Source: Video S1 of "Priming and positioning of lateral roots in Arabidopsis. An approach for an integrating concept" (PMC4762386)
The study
The authors grow Arabidopsis thaliana seedlings on agar plates, vary the path of primary root growth (for example by tilting or rotating the plates) or apply auxin, and examine the number and position of the lateral roots (branches formed along the primary root).

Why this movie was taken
It belongs to the basic description of root system development, before the bending experiments. It shows one seedling, presumably wild-type Columbia-0 under the standard conditions: a vertical agar plate with half-strength Murashige and Skoog medium, 25°C, continuous white light. The exact genotype, seedling age at the start and sucrose content are not stated for this movie. It is a single-panel colour time-lapse of the whole plant, with no fluorescent marker, reporter or stain. The printed clock runs from 0 to 192 h over 97 frames, which is about 2 h per frame. Scale bar 10 mm.

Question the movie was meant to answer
How does the root system of a seedling develop over time, and when and where do lateral roots appear along the primary root?

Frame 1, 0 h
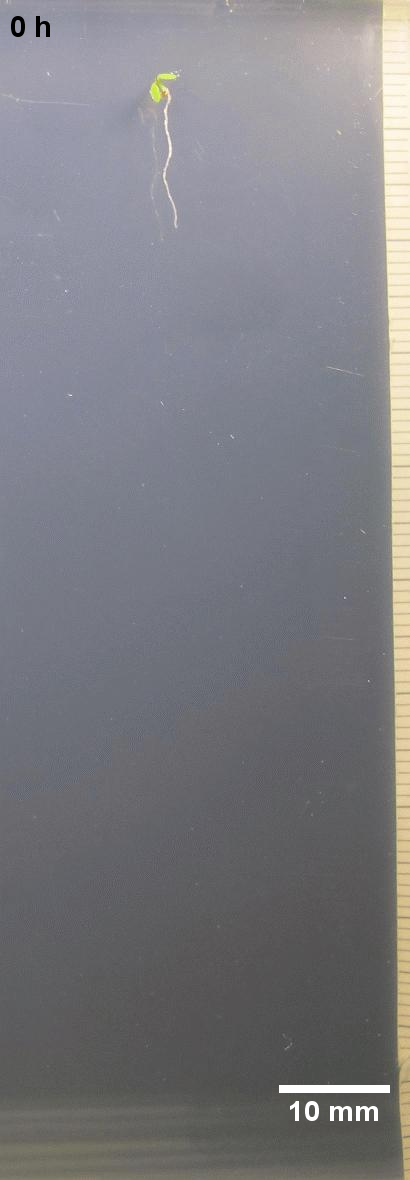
This Arabidopsis seedling is running on a single root axis, with all of its downward growth coming from one primary root tip. In that tip, a stem cell niche and meristem supply new cells, which then elongate several-fold and push the tip forward, while starch-filled columella cells in the cap sense gravity and redirect auxin through PIN carriers to keep growth downward. Other work shows that lateral roots begin well behind the tip: recurrent auxin responses near the meristem prime pericycle cells beside the xylem poles, and some of these later divide, form a primordium and push out through the overlying tissues. Because priming and founder-cell divisions are internal and nothing here is labelled, this movie can report only emergence and elongation, a late readout of earlier decisions.

At 0 h the cotyledons are open and green, so the shoot is probably already photosynthesising, and the primary root is about 12 mm long with no visible laterals; the faint parallel line is its reflection or shadow, not a second root. The root's gentle waves probably record small gravity and surface-contact corrections. Since bends can favour lateral initiation, they are worth remembering, although primordia may already be hidden inside. The movie will test when and where branches appear.

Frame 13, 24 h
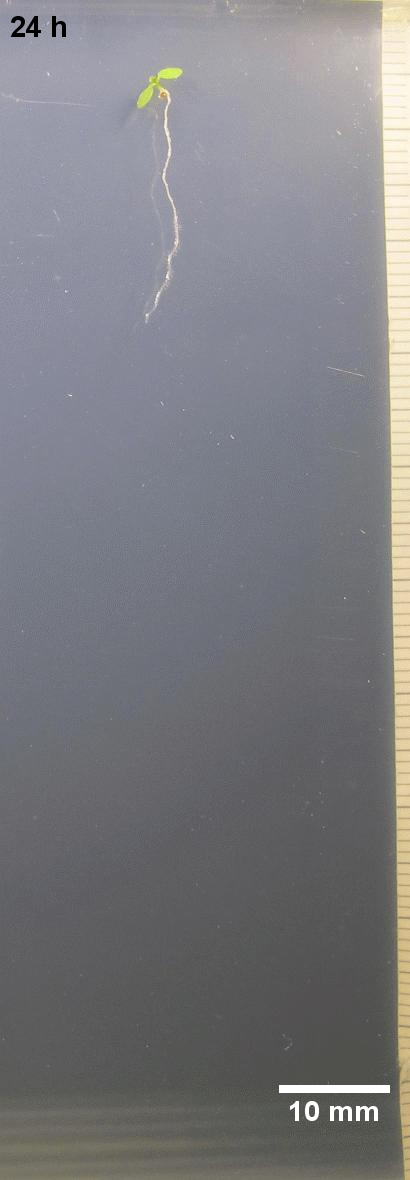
The primary root is still the only growing axis. Its tip adds about 9 mm of new root, going from roughly 12 to 21 mm, and speeds up modestly from about 0.3 to 0.4 mm/h. A meristem enlarging after germination, and so feeding more cells into the elongation zone, would probably account for this, helped by sugar from the cotyledons, whose blades expand visibly over the day. By about 20 h the first true leaves bulge between the cotyledons, so the shoot meristem is also making new organs.

The tip also changes course. It drifts one way until about 4 h, swings back by 8–12 h and then grows obliquely toward the other side, leaving a gentle curve in the newly formed root. Unequal elongation across the root must have made this turn, through gravity correction, surface contact (waving or skewing) or both.

No lateral root has emerged. In other work, the convex side of such a bend often favours lateral formation (PMC4762393), so this curve is a candidate site, but any priming there remains invisible.

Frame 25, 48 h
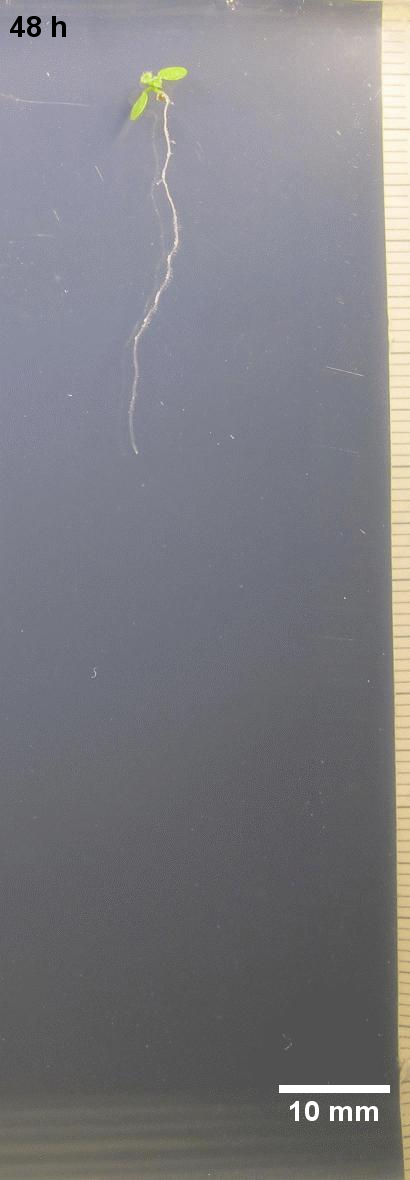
The seedling begins to branch while its primary tip corrects course and grows faster. The tip continues obliquely until about 28 h, turns downward by 32 h and then stays close to vertical, which fits a gravity response: auxin accumulating on the lower flank slows elongation there, so the upper flank outgrows it. Surface contact could also have contributed. The turn leaves a second, sharper bend, fixed in place as its cells stop elongating. The root gains about 12 mm, reaching roughly 33 mm, at about 0.5 mm/h. The young true leaves carry trichomes by about 30 h and keep enlarging, probably adding sugar and auxin for the root.

From about 42 to 48 h the oldest root opens four sites. Projections show at the hypocotyl junction and on the outer side of the bend already present at 0 h by 42–44 h, and two more follow one below the other on the outer side of the next curve up, at about 44 and 46–48 h. They are probably the first laterals, the junction one possibly adventitious, but continued elongation must confirm it. The new bends remain unbranched, as expected if primordia need days to emerge.

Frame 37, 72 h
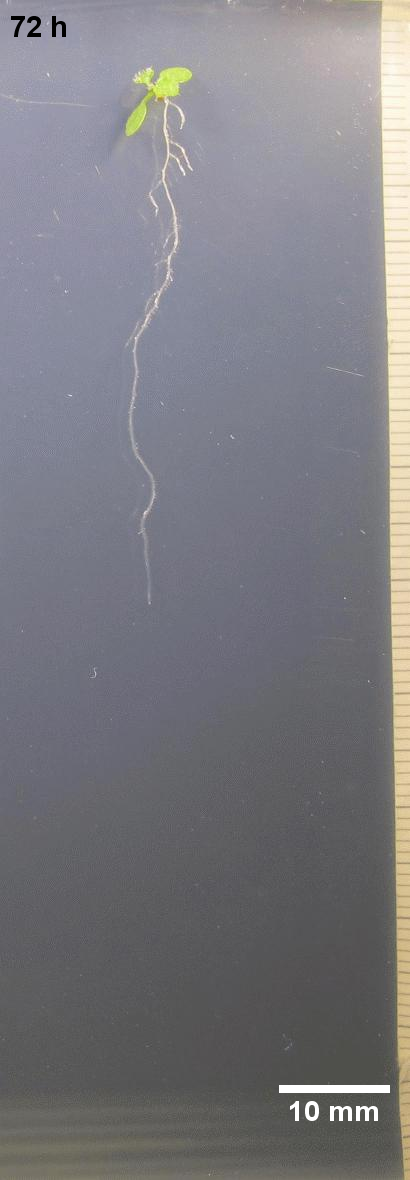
The seedling has become a branched root system: primordia, presumably pericycle-derived, have broken out of the oldest root and now run their own meristems. All four projections seen at 48 h keep elongating, which confirms them as roots: one at the hypocotyl junction (possibly adventitious), a pair just below it and one on the opposite side below that. They arose within about 6 h of each other along several millimetres of root, with no strict order from shoot to tip.

The longest reach about 3–4 mm and slant or curve downward, growing more slowly than the primary root. The pair and the opposite lateral sit on outer sides of curves, consistent with bend-biased positioning. From about 60 to 70 h two more laterals emerge a little farther down. The upper leaves the inner side of its curve, so the bias is not absolute. Small projections below them, one possibly at the 32 h bend, await confirmation.

The primary tip still adds about 14 mm (0.6 mm/h), swinging one way, back, then downward by 72 h, leaving fresh bends. Expanding true leaves probably help to fuel both growth and branching.

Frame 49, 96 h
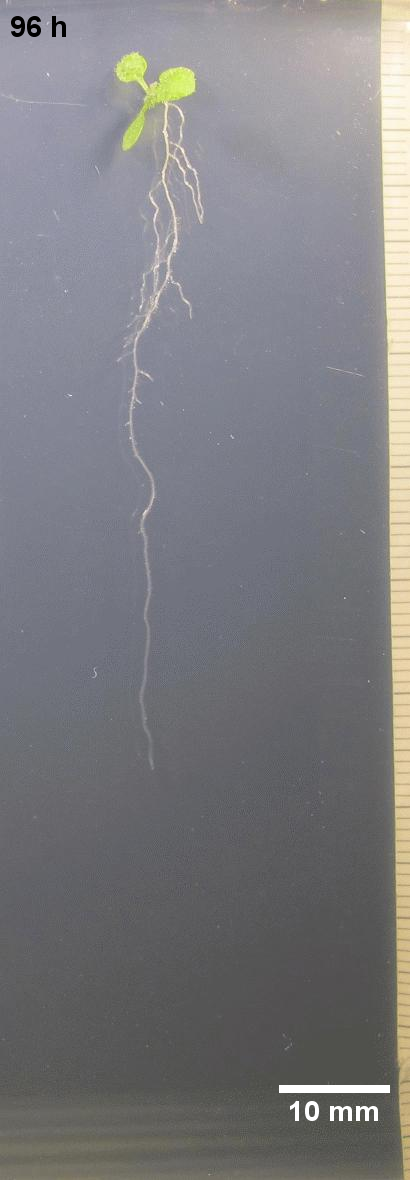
The seedling extends branching down the primary root while its tip keeps growing: about 15 mm in 24 h, steady near 0.6 mm/h, so shoot supply probably still supports both. True leaves enlarge, one lifting on a lengthening petiole.

The clearest positional evidence comes from the curve made at about 8–12 h. A bump on its outer side at 72 h elongates from 76 h into a lateral of about 4 mm. That tissue thus took roughly 2.5 days to show a branch, a plausible time for pericycle founder cells to divide, build a primordium and emerge. Bend-linked auxin accumulation could explain its side, but at least one other branch seems to leave the opposite side just above, so bending is not the sole rule.

The older pair gains about 5 mm, around 0.2 mm/h, and converges while descending, showing laterals still well behind the primary. Farther down, short outgrowths appear by 84–92 h; the youngest 30 mm or so lacks clear laterals.

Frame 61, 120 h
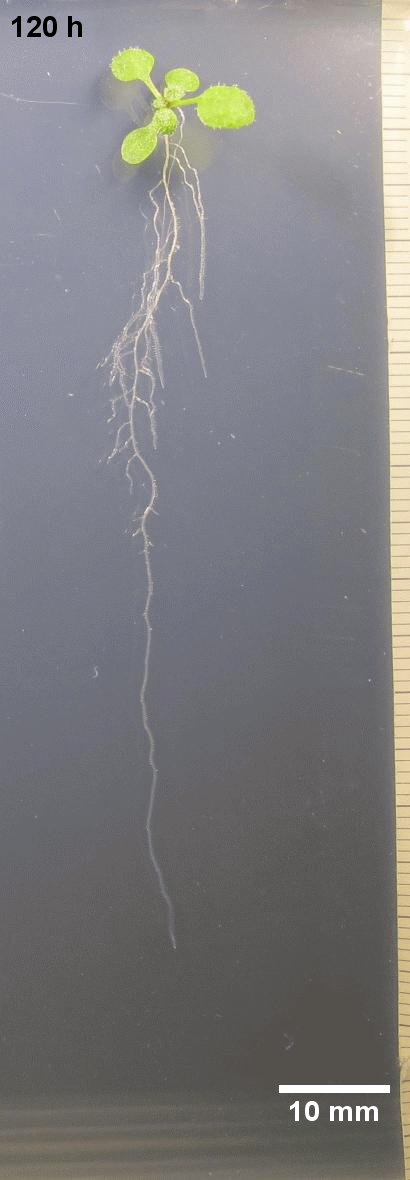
The seedling now lets its branches mature while the branching zone follows the primary tip. The longest lateral of the converged pair gains about 7 mm (nearly 0.3 mm/h, up from 0.2) and runs almost straight down, while the outer-curve lateral gains between 5 and 6 mm and steepens. Their meristems and elongation zones have probably enlarged, and gravity sensing now steers them more strongly; in other work, laterals emerge at shallow angles and later bend down as auxin signalling rises in their tips (PMC5979548). Root hairs fringe the new growth, adding absorbing surface.

Short outgrowths seen at 96 h lengthen on both sides, and from about 110–116 h tiny projections appear at and just below the lower of the sharp bends made after 48 h. At least one is on its outer side, a little over two days after that tissue formed, but another lies opposite. A short, forked knob also appears on the oldest root by about 106 h and then stays the same size, so it may be a stalled lateral or clumped root hairs.

The primary tip adds about 16 mm (0.65–0.7 mm/h), with roughly 36 mm lacking clear laterals, so emergence lags behind tip growth. New true leaves expand in the rosette, so branching probably is not yet draining the primary root of sugar.

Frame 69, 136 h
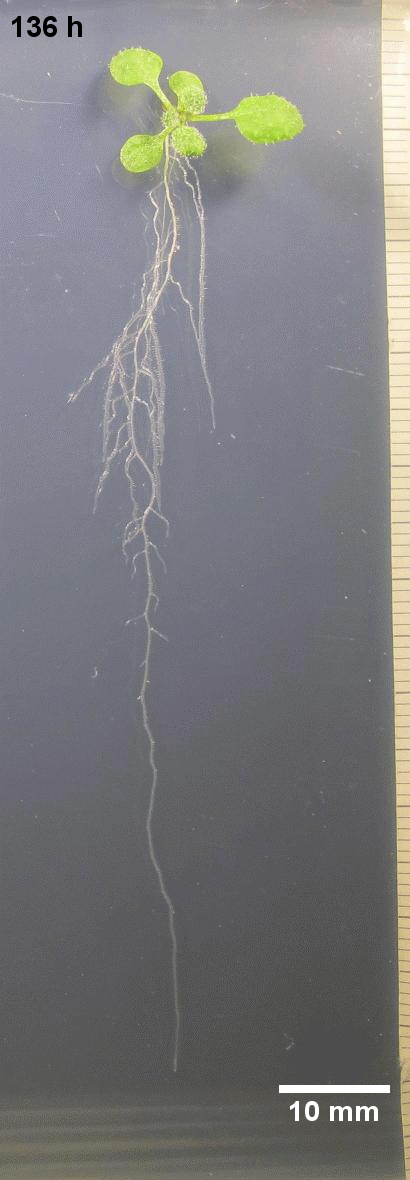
The seedling runs two waves down the same axis: the primary tip makes new root, and behind it older tissue releases laterals. The tip adds about 11 mm in 16 h (0.7 mm/h), turning from oblique to nearly vertical by about 126 h and leaving one new gentle bend.

Projections at the lower sharp bend lengthen into laterals of 2–3 mm on both sides, confirming emergence there. About 6–9 mm farther down, small outgrowths become clear by 122–130 h, in tissue formed a little over two days earlier. They alternate sides, and each sits on the outer flank of a shallow wave, so even slight bending may influence side choice.

Branching also moves up one order. By about 128 h a nub leaves the sharp outer bend near the base of an early first-order lateral, so a root that was itself a branch is now probably forming laterals.

Older laterals accelerate: the longest grows about 0.35 mm/h and the outer-curve lateral about 0.3, probably from larger meristems. One branch still grows at roughly 45° at about 0.25 mm/h, so gravity response differs among laterals. The largest leaf dips, then rises by 134–136 h, possibly through uneven petiole growth or circadian movement.

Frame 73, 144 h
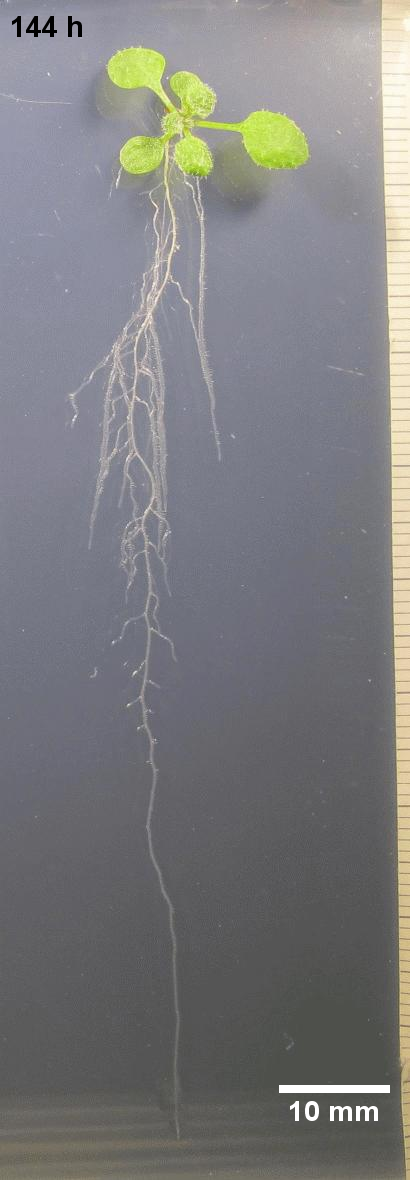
The seedling keeps its emergence front at a near-constant distance behind the growing tip. The primary root adds about 6 mm in 8 h (roughly 0.75 mm/h), while outgrowths appear on alternating sides of the next 5 to 6 mm of older root. The bare zone therefore stays near 34 mm, about two days of growth, as expected if primordia need a fairly fixed time to emerge. Laterals just above the front lengthen and curve downward.

The branch previously held at about 45° hooks steeply downward by 138 h and then keeps growing at about 0.3 mm/h. In other work, laterals leave such a plateau when auxin signalling rises in the tip and the columella regains a strong gravity response (PMC5979548), which is a likely cause, although contact with an obstacle could also have deflected it. The outer-curve lateral reaches about 0.4 mm/h, now matching or exceeding the longest lateral. The second-order branch reaches about 1 mm.

From about 140 h another root emerges from behind the lower cotyledon; its origin is hidden, so it could be adventitious. The largest leaf lowers again, compatible with a growth or circadian rhythm.

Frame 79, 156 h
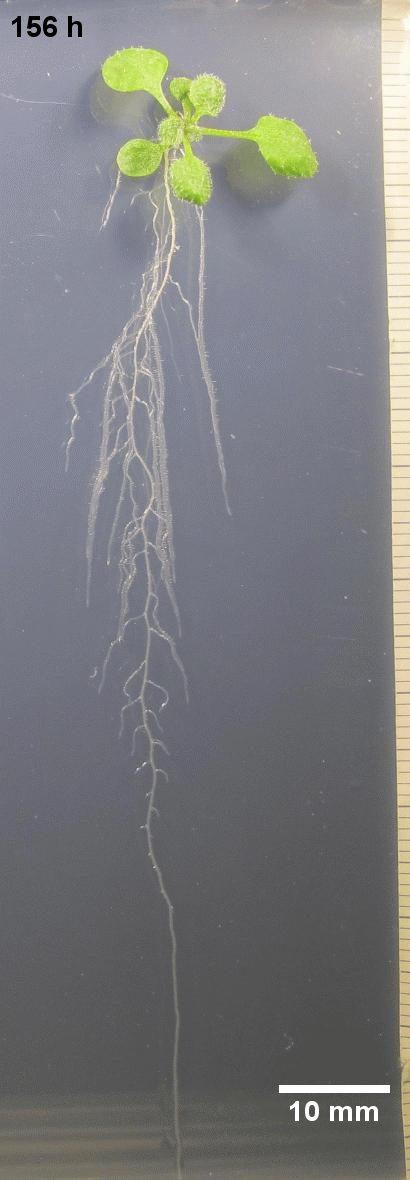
The seedling keeps opening sites of lateral emergence towards the tip, while older laterals take up more of its growth. The emergence front moves about 9 mm along the primary root in 12 h, close to the tip's recent pace, which further supports a fairly steady primordium schedule of about two days. A bump appears by about 150 h on the outer side of the curve laid down near 103 h, and others follow farther down, mostly on alternating sides. The sharper bend just beyond shows no clear branch yet.

The primary tip grows about 0.7 mm/h until it reaches the edge of the view around 150 h, so its later growth and the bare zone's length can no longer be measured.

The hooked branch descends about 4 mm (0.3–0.35 mm/h), so its turn has not cost it growth. Its meristem evidently remains active. The second-order branch lengthens slowly and begins to arch downward. The two leading laterals grow about 0.4–0.45 mm/h, and the root behind the lower cotyledon about 0.3. The lower leaf lengthens and expands until about 154 h, probably adding sugar supply.

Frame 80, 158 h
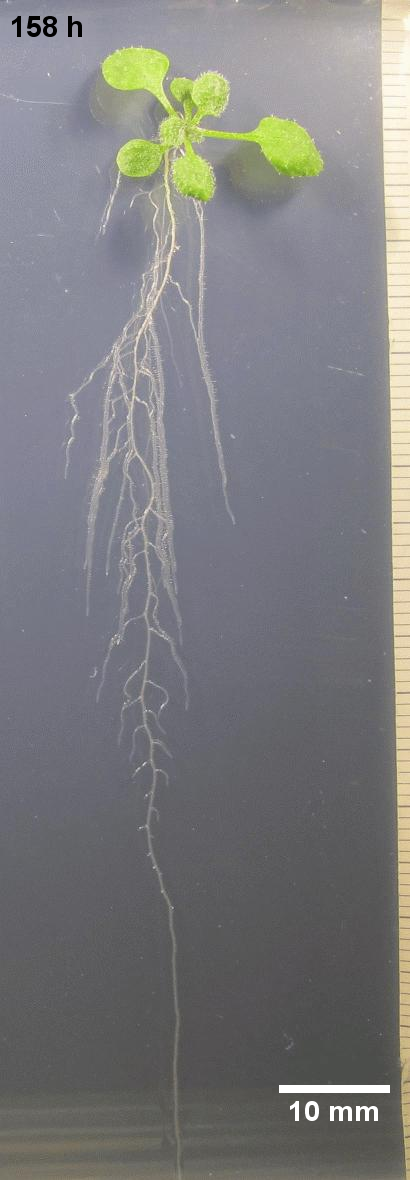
The seedling spends these two hours mainly elongating organs it already has. The leading outer-curve lateral adds about 0.8 mm and its main rival nearly as much, roughly 0.4 mm/h each. The root partly hidden by the lower cotyledon gains about 0.6 mm. Those rates match the previous interval, so their meristems are probably supplying cells to the elongation zones at a steady pace. On the oblique stretch of primary root above the sharper bend, a few tiny outgrowths become more distinct, about two days after that tissue formed. A faint spot at the bend itself is too small to call a branch.

The shoot changes posture more noticeably. The largest leaf reaches about 0.5 mm farther out, while the lower true leaf looks shorter but broader. A blade cannot shorten that fast by growth, so this leaf has probably tilted its tip relative to the camera through unequal petiole growth, possibly under circadian control. Some of the larger leaf's gain may likewise be tilt rather than elongation.

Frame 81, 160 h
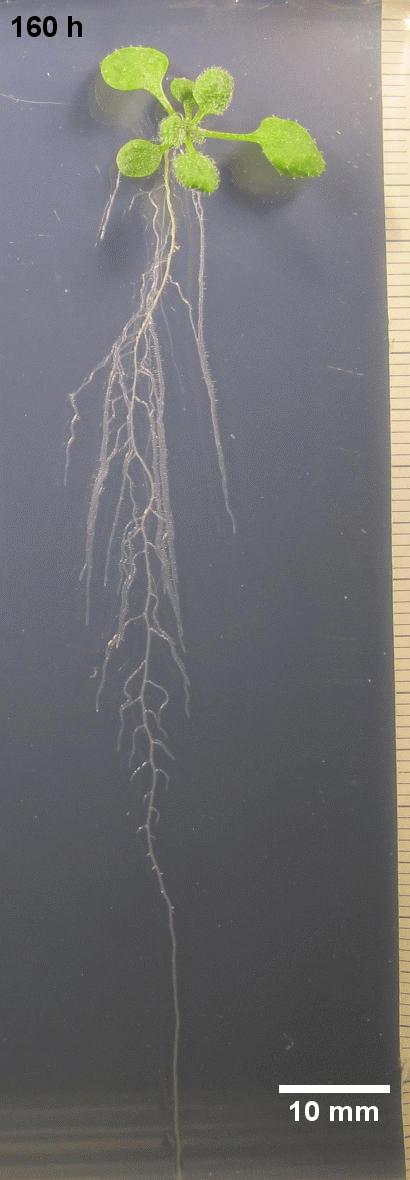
The seedling keeps elongating its established roots while its leaves continue to change posture. The outer-curve lateral and the longest one on the opposite side each gain about 0.8 to 0.9 mm. The hooked branch gains about 0.7 mm and the root behind the lower cotyledon about 0.6 mm. These laterals show no clear slowing, so their meristems and elongation zones are probably still well supplied.

Emergence creeps on down the primary root. One more outgrowth becomes distinct on the oblique stretch, and a small nub now marks the outer side of the sharper bend, about two days after the tip laid it down.

The lower true leaf foreshortens further: its tip retreats another 0.5 to 0.7 mm toward the rosette, uncovering older root that was already there. The continued retreat strengthens the earlier reading of tilt, probably from unequal elongation across the petiole. A circadian rhythm can persist in continuous light, but this interval cannot show one. The largest leaf shifts only slightly outward and down, so the leaves are not moving in unison.

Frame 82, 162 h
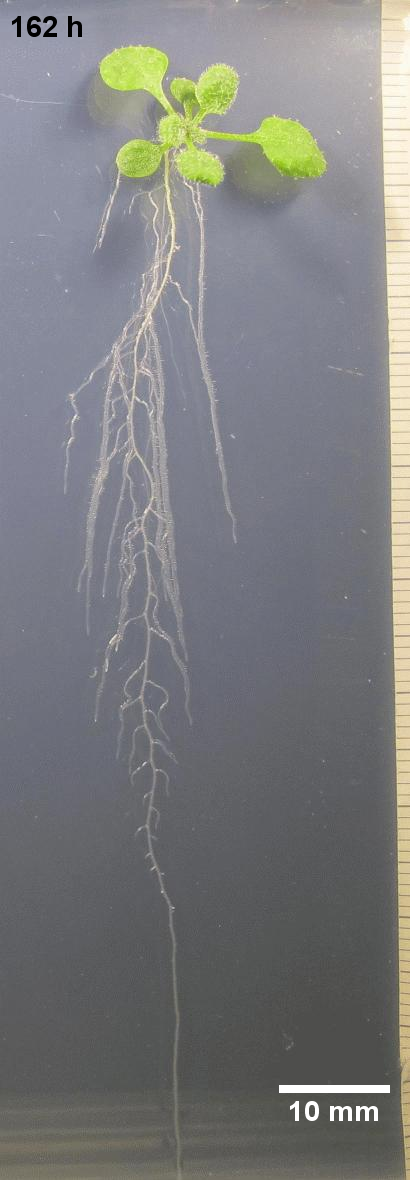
The seedling continues to divide its growth among several established lateral meristems, with no sign that any of the leaders is being shut down. The outer-curve lateral and the longest one on the opposite side each descend about 0.9 mm, the hooked branch about 0.7 mm and the root behind the lower cotyledon slightly less than 1 mm. Carbon supply probably still meets demand at these tips. Near the emergence front, the tiny outgrowths above the sharper bend lengthen slightly and the nub at the bend persists, so both probably have working meristems.

The lower true leaf keeps reorienting: its tip retreats another 0.6 to 0.7 mm toward the rosette, while its outer edge swings about 0.4 mm sideways. The blade is therefore probably rotating as well as tilting, through uneven petiole growth. The largest leaf stays almost still, which argues against a shift of the whole rosette.

This movement exposes two converging strands just below the rosette. They lie where the earliest laterals met during their first days of growth, so they are probably those older roots rather than new ones.

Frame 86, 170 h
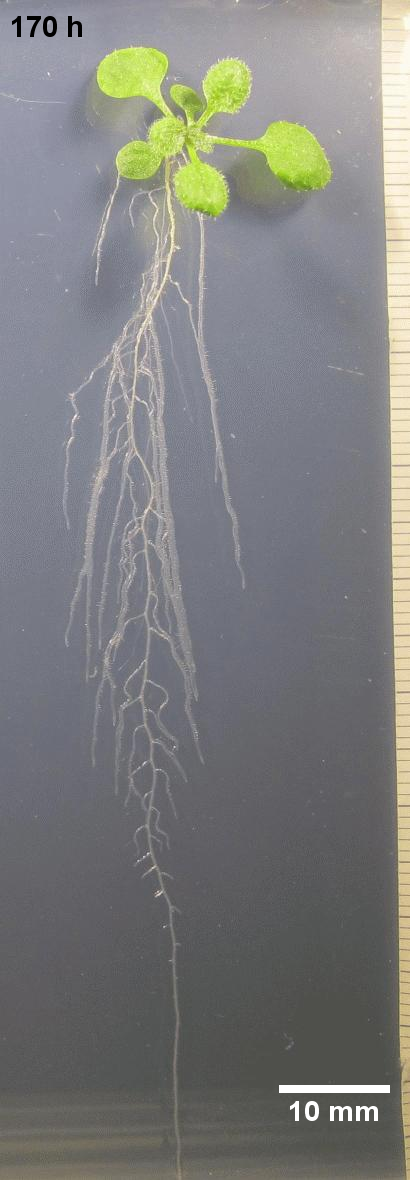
The seedling keeps both root programmes running, elongating established laterals while carrying emergence farther down the primary root. The leading laterals on both sides each add about 4 to 5 mm in 8 h, or 0.5 to 0.6 mm/h, up from 0.4 to 0.45. They now approach the primary root's last measurable rate, probably because their meristems have enlarged. The hooked branch and the root behind the lower cotyledon gain about 3 to 3.5 mm.

The nub on the outer side of the sharper bend lengthens into a short lateral, which confirms emergence there. Below it, small outgrowths appear on alternating sides by 166–170 h, as far as about 5 mm down. That tissue formed about two days earlier, so the schedule holds even though the tip is out of view.

The lower true leaf stops retreating by about 164–166 h and then swings outward, its tip advancing about 2 mm between 168 and 170 h as its petiole comes into view. That reversal is far too fast for growth alone and strongly supports tilt. Circadian control remains possible, but one reversal cannot establish a rhythm.

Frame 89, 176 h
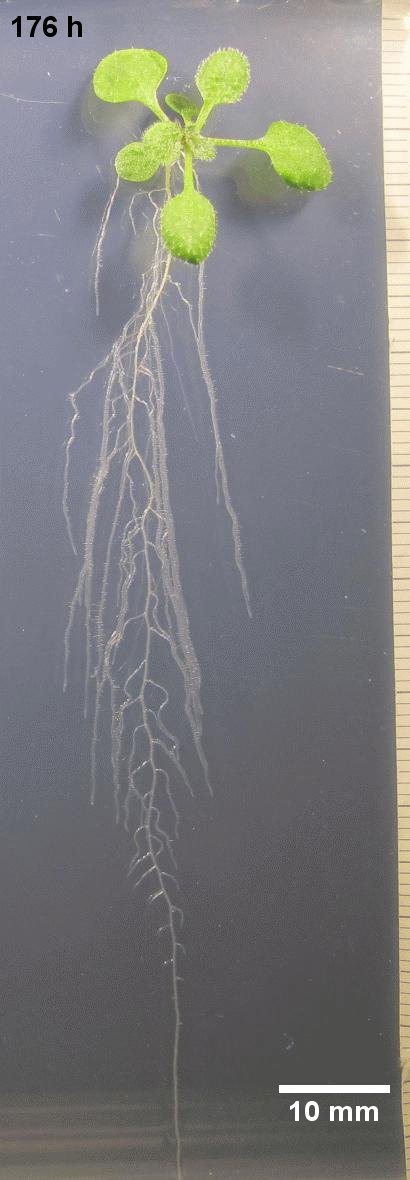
The seedling keeps feeding its lateral meristems while its younger leaves continue to reorient. Several long laterals gain about 3 to 3.6 mm in 6 h (0.5 to 0.6 mm/h). The outermost one, the outer-curve lateral, gains about 2.7 mm, the root behind the lower cotyledon nearly 3 mm and the hooked branch about 2.4 mm, so none of these is stalling. The lateral at the sharper bend has lengthened further, and outgrowths continue on alternating sides to about 10 mm below it, again roughly two days after that tissue formed.

The lower leaf's tip travels about 4 mm outward, in steps of roughly 1.9, 1.4 and 1.1 mm, as its blade swings over the primary root. This slowing arc fits a tilt that is easing, probably with some growth. An upper trichome-bearing leaf also extends about 1 mm, mostly after 172 h, while the largest barely moves, so any rhythm is staggered.

The move uncovers a root leaving close to the rosette base, separate from the laterals below. It is probably the junction root that emerged by 44 h. The converging strands noted at 162 h are therefore probably early roots meeting.

